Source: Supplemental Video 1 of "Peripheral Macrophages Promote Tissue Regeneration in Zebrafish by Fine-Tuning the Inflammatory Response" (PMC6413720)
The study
The authors sort larval tail macrophages by location, either in the caudal hematopoietic tissue (CHT) or in the periphery, amputate the tail fin, and test what each group does in inflammation and regeneration.

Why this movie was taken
To follow single macrophages of known starting location after injury. Tg(mpeg1:Dendra2) larvae carry green Dendra2 in macrophages; before amputation at 72 hpf, a group 400-600 µm from the cut line was photoconverted to red, in the CHT (A, top) or the periphery (B, bottom). Blue marks the tracked cell and its path. The yellow outline labelled CHT is shown only at the start; the two straight yellow lines bound the damage site. The elongated orange objects along the upper edge are not identified. Widefield epifluorescence of the tail, 4x, every 5 min; printed clock (h:min) 00:30 to 24:30 after amputation. Scale bar length not given in the available text.

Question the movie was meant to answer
How do macrophages starting in the CHT or the periphery move after amputation, and does their behaviour depend on starting location?

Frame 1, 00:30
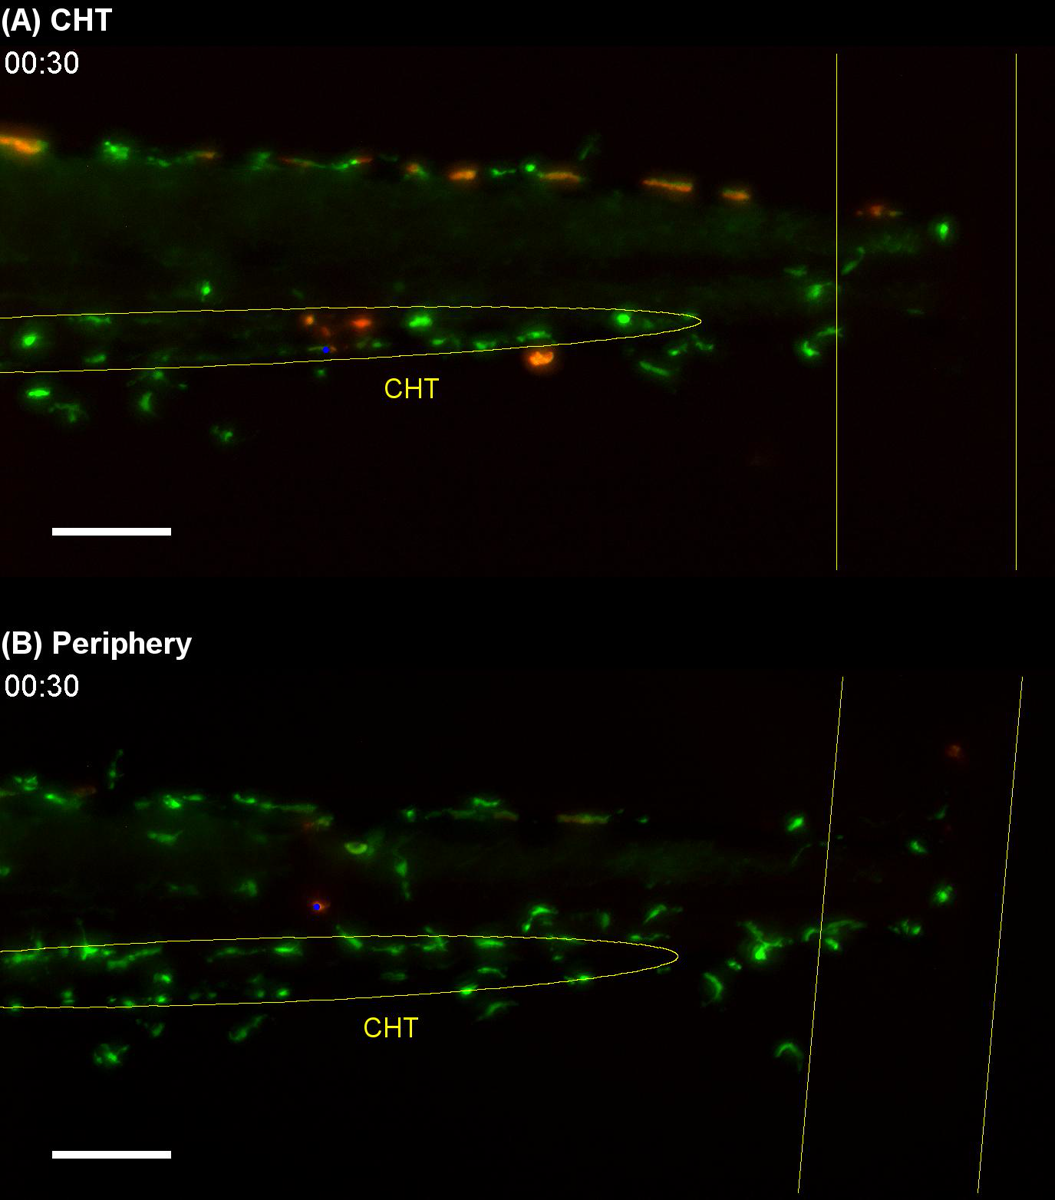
The system is the innate immune response of a 3-day-old zebrafish tail just after its fin was amputated. Macrophages, which express Dendra2 from the mpeg1 promoter, occupy two settings here: the CHT, a ventral blood-forming niche threaded by the caudal vein plexus, and the peripheral tissue around it. In other work on the larval fin fold, recruiting macrophages to a cut depended on intracellular calcium release, while reactive oxygen species such as hydrogen peroxide were needed for their activation rather than their arrival (PMC8032883). The experiment asks whether a macrophage's starting location affects its answer to the wound. Photoconverted Dendra2 keeps marking a cell after it leaves, though newly made protein will gradually mix in.

At 30 minutes, both tracked cells are still far from the damage site. One sits at the ventral margin of the CHT near a few other converted cells, and the other lies dorsal to the CHT. Close to the latter, one macrophage already carries both Dendra2 forms, so a mixed signal can come from partial conversion at the start. Many unconverted macrophages remain in the CHT and along the trunk, so the pool is largely undeployed. A few already occupy the damage zone, more in the periphery larva, and elongated or curved macrophages lie just in front of it. These cells are probably local residents or very early responders; one frame cannot tell which, nor show direction of travel. Each condition is a single larva, so their different cell numbers need not reflect starting location.

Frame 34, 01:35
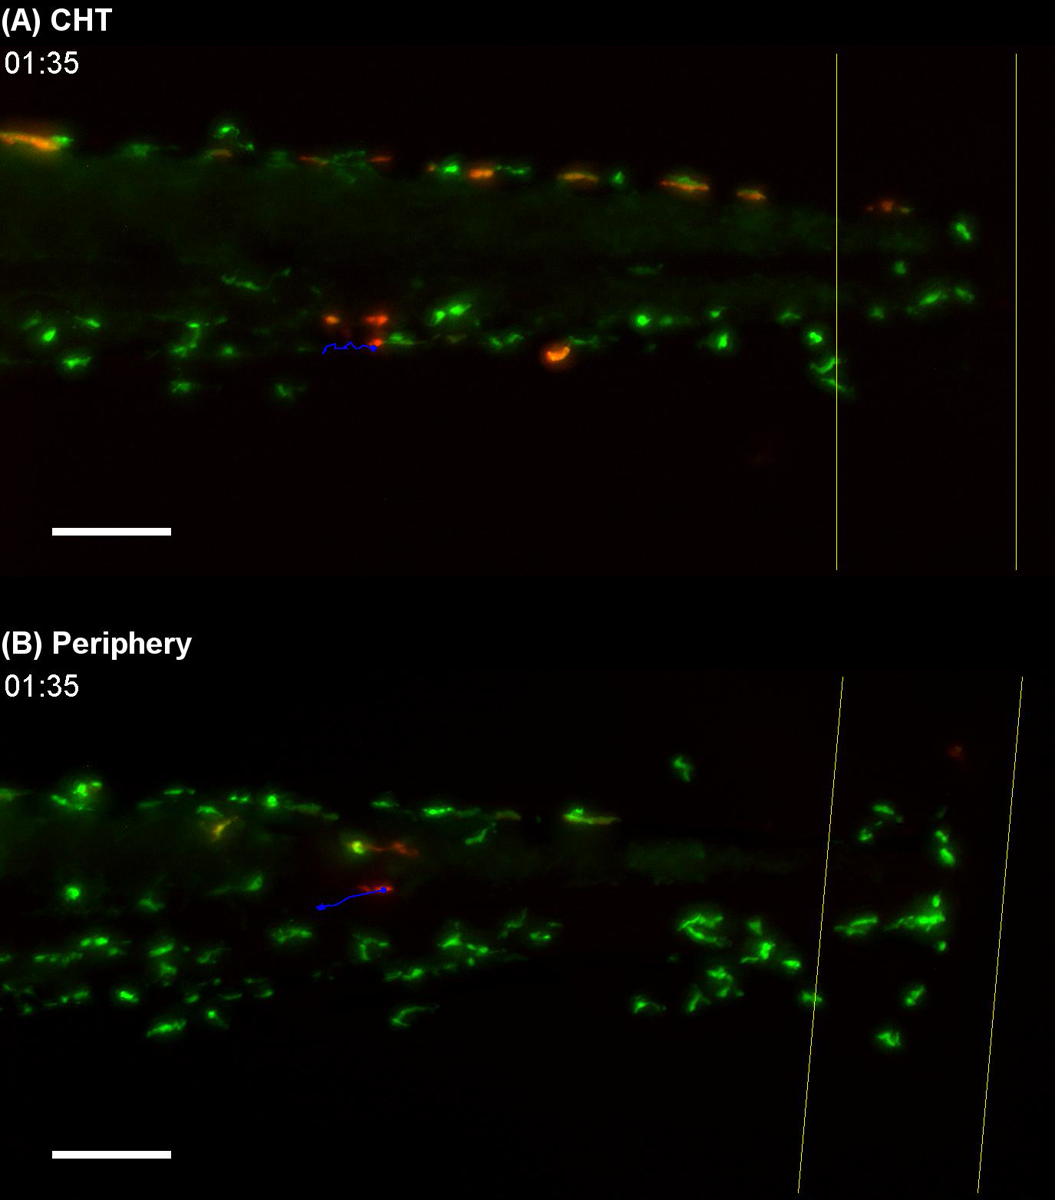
Recruitment is under way, and macrophages nearest the wound supply most of it. In both larvae more cells now occupy the damage zone. In the periphery larva, a curved macrophage ventral to the CHT crossed into the zone, others cluster just short of it, and the tissue behind them has thinned out. This is what a signal spreading from the cut edge should produce, though the gradient itself is not visible.

Both tracked cells have started toward the wound, but differently. The CHT macrophage advances in small steps along the niche's ventral margin, perhaps guided or slowed by vessels and stroma. Part of its displacement is the whole tail shifting. Two converted neighbours have barely moved relative to the tissue, so CHT cells are not responding in unison. The peripheral macrophage stayed rounded and still until about 01:10, then elongated and moved farther in 25 minutes than its CHT counterpart had in the hour. It probably polarised once attractant reached it, but one cell per site cannot establish a difference by origin.

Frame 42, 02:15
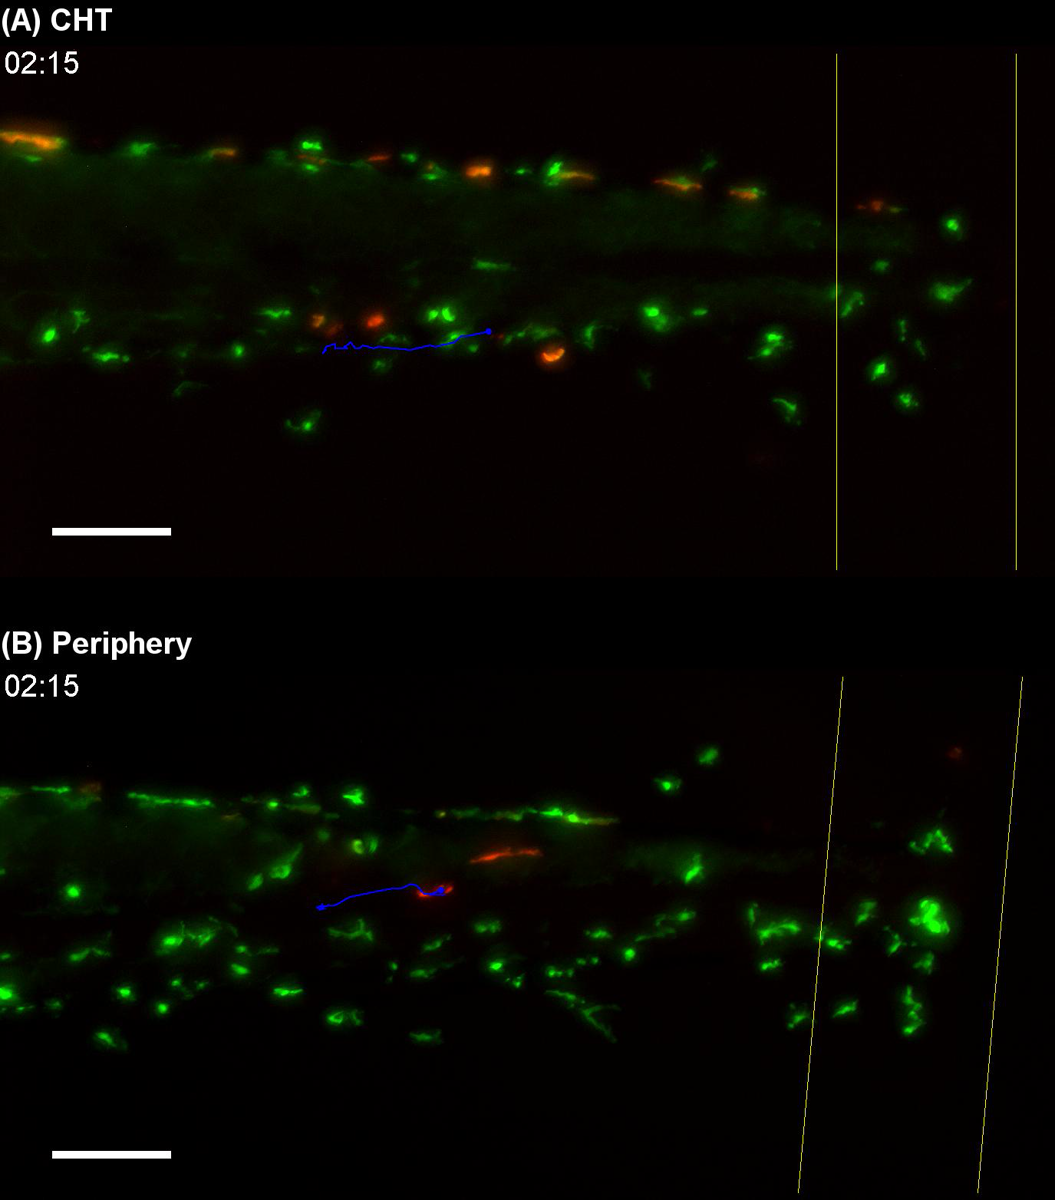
The CHT macrophage has shifted into sustained migration. In 40 minutes it covers about four times its progress of the previous hour, once the tail's own shift is discounted, running along the ventral margin and then veering slightly dorsally, so the niche does not simply hold it back. Its signal is weak among unconverted cells, so the late path relies on the authors' tracking. Its two converted neighbours remain in place, which suggests cells must individually become ready to move.

The tracked peripheral macrophage instead slows, covering about half as much ground. It contracts and bends around 01:55 while still advancing, then wavers near 02:05-02:15 without further gain. It may be re-forming its leading edge, probing an obstacle or handling debris. Meanwhile a second converted peripheral cell stretches out and moves well ahead, so the speed difference between the tracked cells has reversed and varies within one site.

Nearer macrophages keep arriving: ventral fin-fold cells enter the damage zone in the CHT larva, while in the periphery larva the waiting group reaches its border and cells gather into a bright clump near the cut, possibly around debris.

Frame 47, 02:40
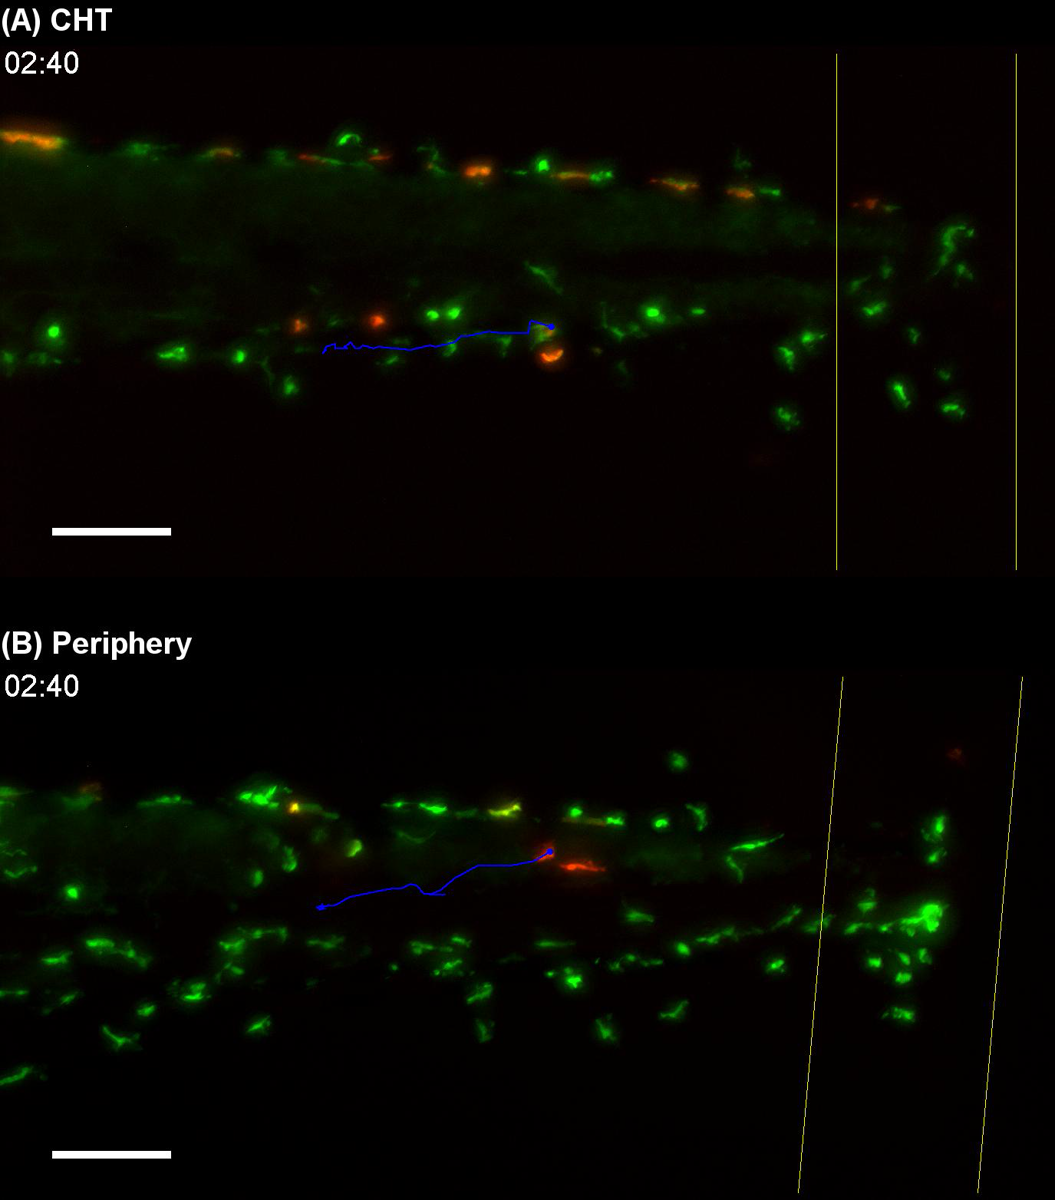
Both tracked macrophages move in bursts, so how far each gets depends on how its runs and pauses fall. The peripheral cell stops wavering, turns dorsally by 02:20 and makes an elongated run toward the wound, covering roughly twice the distance of the CHT cell over these 25 minutes. By 02:35 it has almost caught the second converted peripheral cell, then slows and shortens behind it, perhaps sensing the neighbour or repolarising. The CHT cell runs until about 02:25, then lingers beside a bright crescent-shaped object at the niche margin. This object has shifted only with the tail, so it may be pigment rather than a macrophage; in other work, trunk pigment glows like converted protein and is recognised by its immobility (PMC7604347). The lingering could reflect contact, an obstacle or simple overlap in widefield. The lead has switched again, still with one tracked cell per site.

In the periphery larva, unconverted ventral macrophages now form a file leading into the damage zone and the clump near the cut. A tissue boundary or vessel may channel them, or arrived cells may add attractant. In the CHT larva, ventral cells already inside the zone push closer to the cut edge.

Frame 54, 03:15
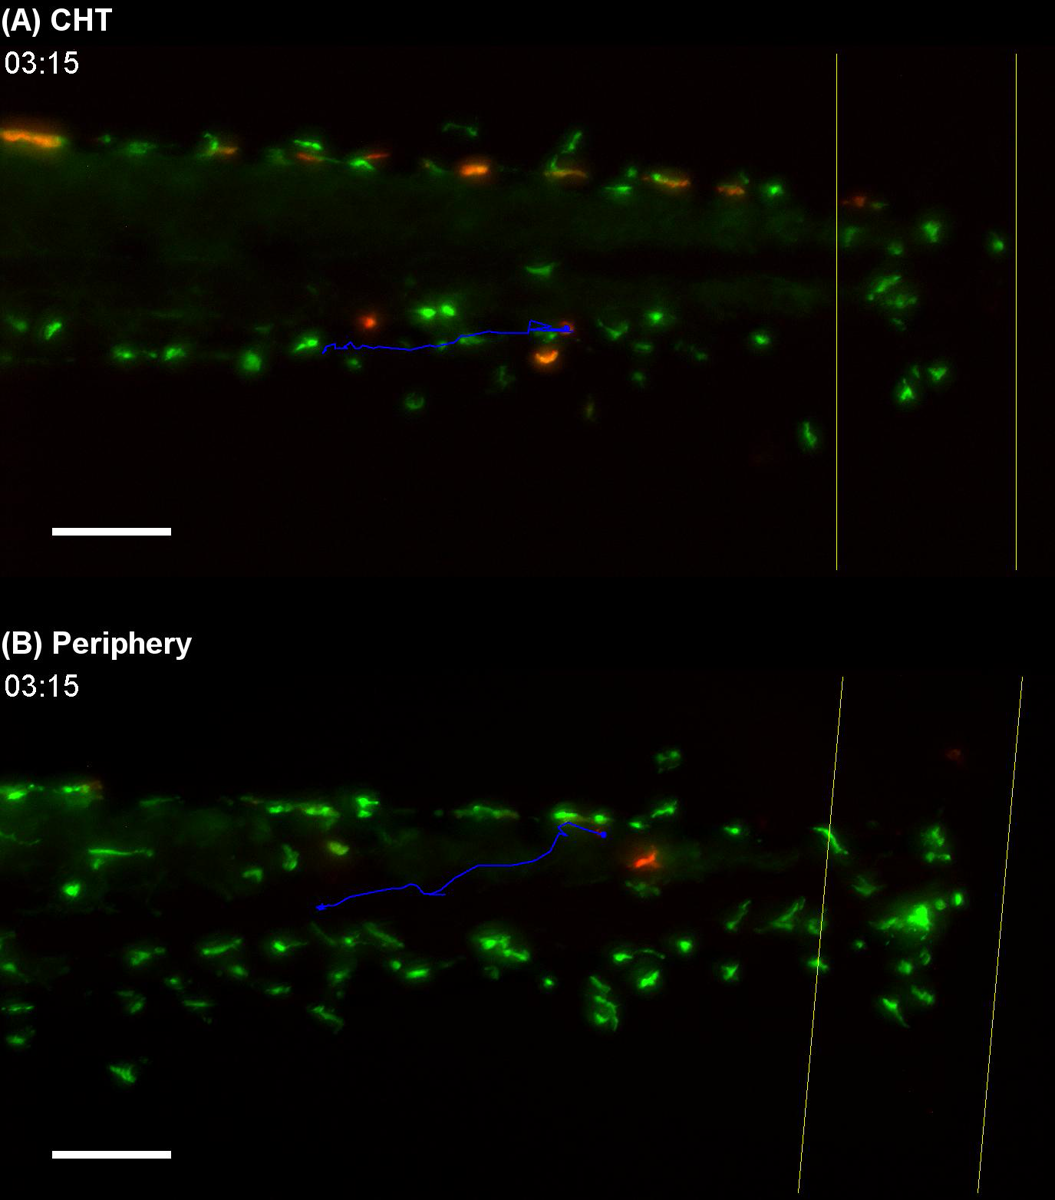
Macrophages are still reaching the wound, but the two tracked cells make little direct progress, so attraction biases their paths without dictating each turn. The peripheral cell veers dorsally away from its converted neighbour until about 03:00, then turns toward the wound along the row of macrophages at the dorsal margin. It may be avoiding that neighbour or following tissue planes there; its faint signal makes the late path rely on tracking. The neighbour touches or overlaps an unconverted cell, becomes branched, then shortens and moves on.

The CHT cell backtracks and lingers beside the immobile crescent, slips just past it by about 03:05, then nearly stops. One converted CHT neighbour stays put; the other is no longer recognisable, having moved, dimmed or left focus. A macrophage with mixed Dendra2 appears beside the crescent and moves ventrally into the fin fold by 03:15. It may be a partly converted CHT cell, which would mean that cells leave this niche individually.

In the periphery larva, the ventral file breaks up, which argues against a fixed channel, while an elongated macrophage enters the damage zone more dorsally. Leading cells in both larvae approach the cut.

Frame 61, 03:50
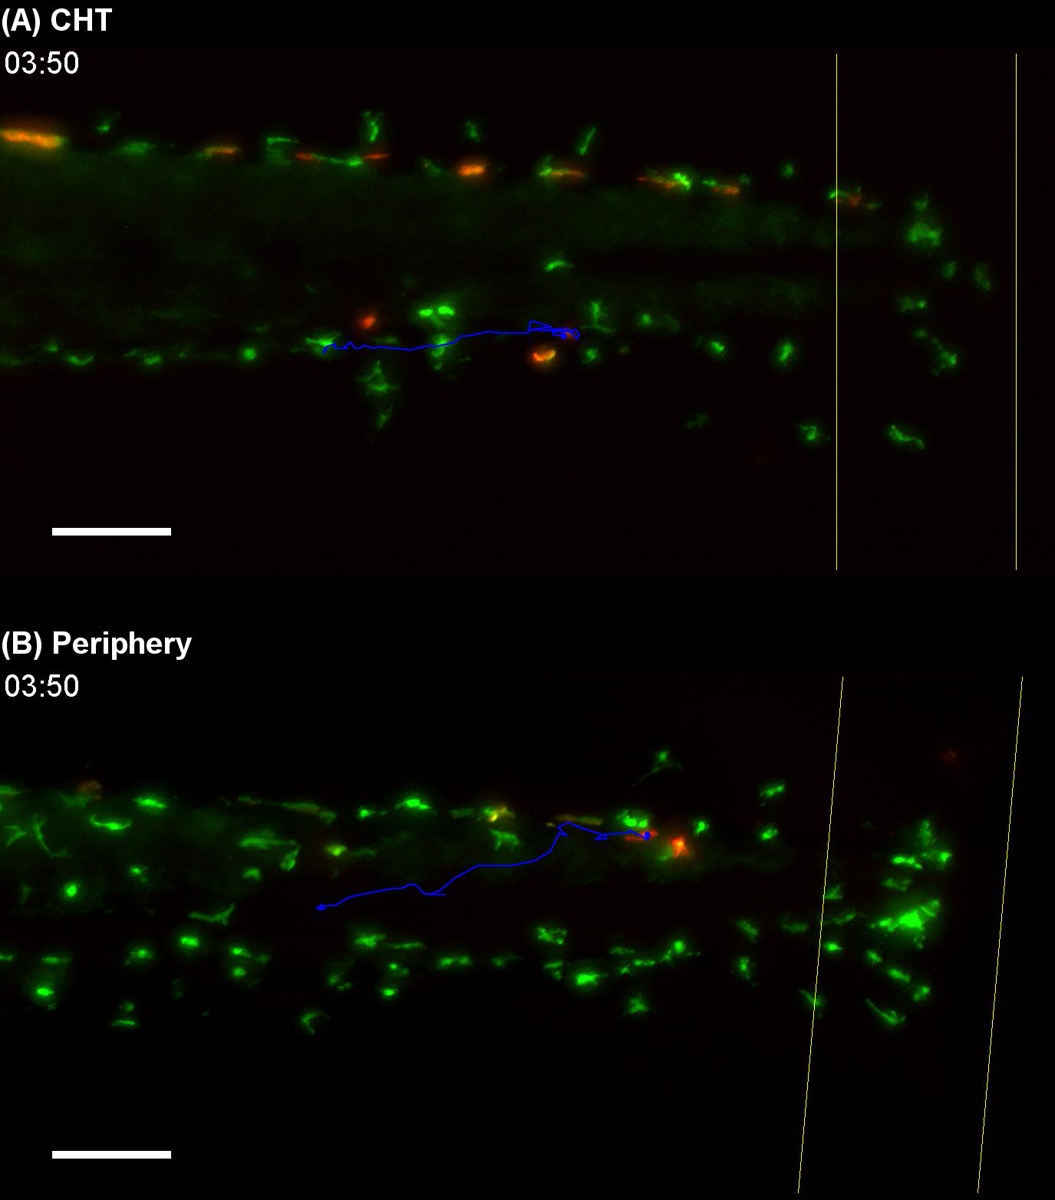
Arrival at the wound is turning into retention. In the periphery larva, the elongated macrophage that had just crossed into the damage zone runs on to the dorsal group near the cut by about 03:30 and stays beside it. The bright clump below persists as more ventral cells cross behind. Attractant is probably strongest there, and arrived cells may stay to engulf debris. In the CHT larva, the loose group inside the zone spreads along the cut, and one cell moves ventrally, parallel to it.

The tracked peripheral macrophage pauses until about 03:30, then elongates and moves toward its converted neighbour, slowing again by 03:50. That neighbour branches and curves with little progress, then compacts and shifts dorsally. The two now nearly meet beside unconverted cells, which weakens my suggestion of avoidance.

The CHT macrophage makes almost no net progress close to the immobile crescent, and the converted cell left near its starting place also stays put. Other macrophages spread into the ventral fin fold nearby, so the tissue does not block movement generally. Its stall could reflect local contacts or weak attraction.

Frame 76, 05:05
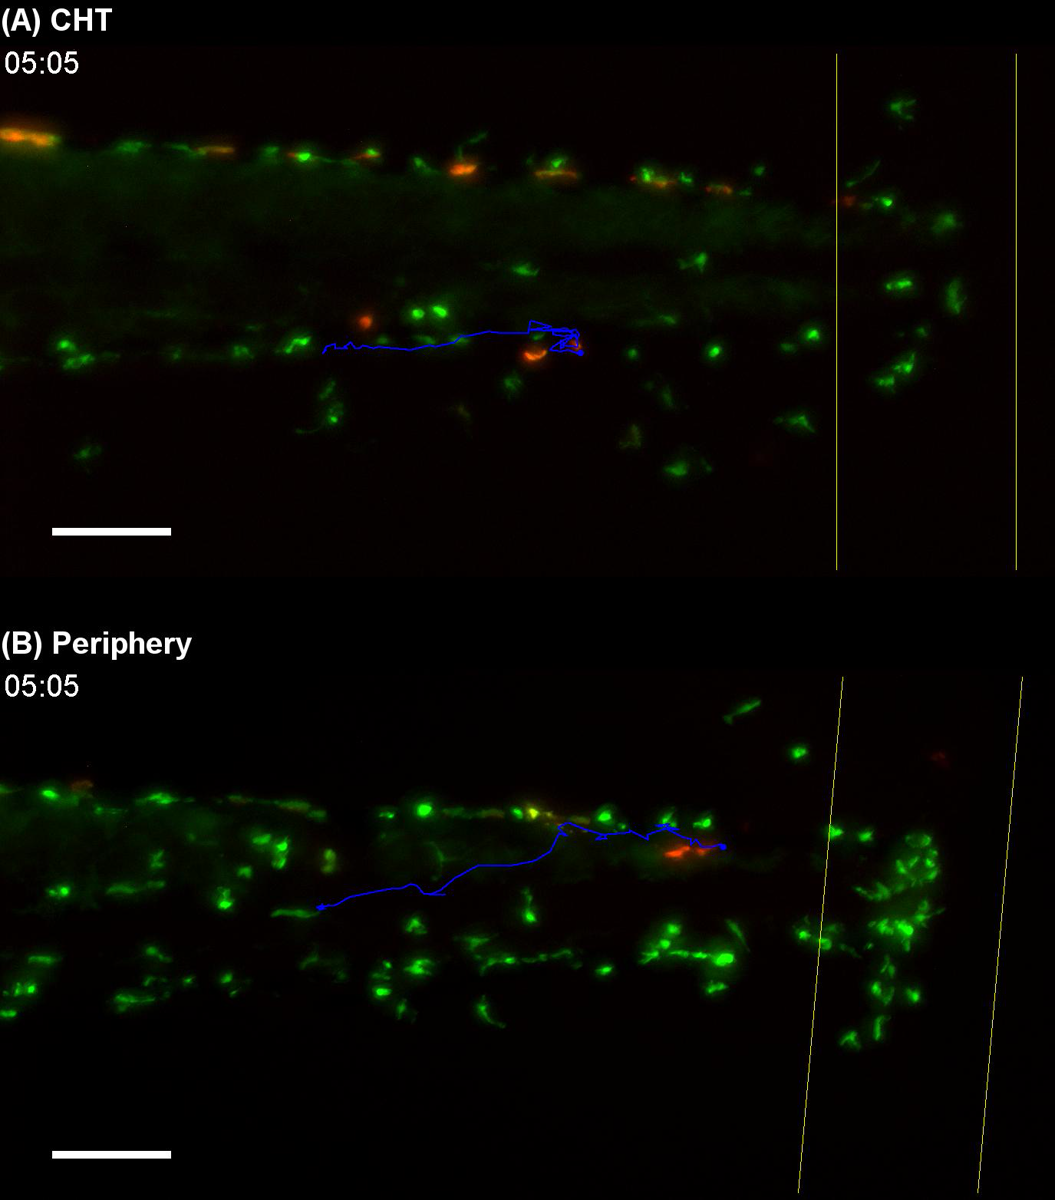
The wound response now differs between the two larvae. In the periphery larva it is still filling: cells keep crossing the border, and the loose groups and bright clump near the cut become a dense band along much of the edge, consistent with arrivals being retained. Ventral macrophages again stretch into a chain ending in a bright group short of the border, so dismissing a guiding path from the earlier break-up was premature. In the CHT larva, cells redistribute along the cut: ventral ones shift dorsally, while a macrophage enters through the dorsal fin fold.

The CHT cell makes almost no net progress, and its path knots beside the immobile crescent. It is motile but not directed, perhaps searching under weak attraction or held by contacts. The crescent keeps its shape and place while its signal fades, which fits pigment or another fixed structure better than a sessile macrophage. Two mixed-Dendra2 macrophages meanwhile roam the ventral fin fold close by, so other cells move freely past the stalled one.

The tracked peripheral cell wavers until about 04:15, then slowly bends ventrally toward the wound. Its converted neighbour elongates and slips back, so the tracked cell overtakes it. Close passage thus does not stop migration, though widefield cannot establish contact.

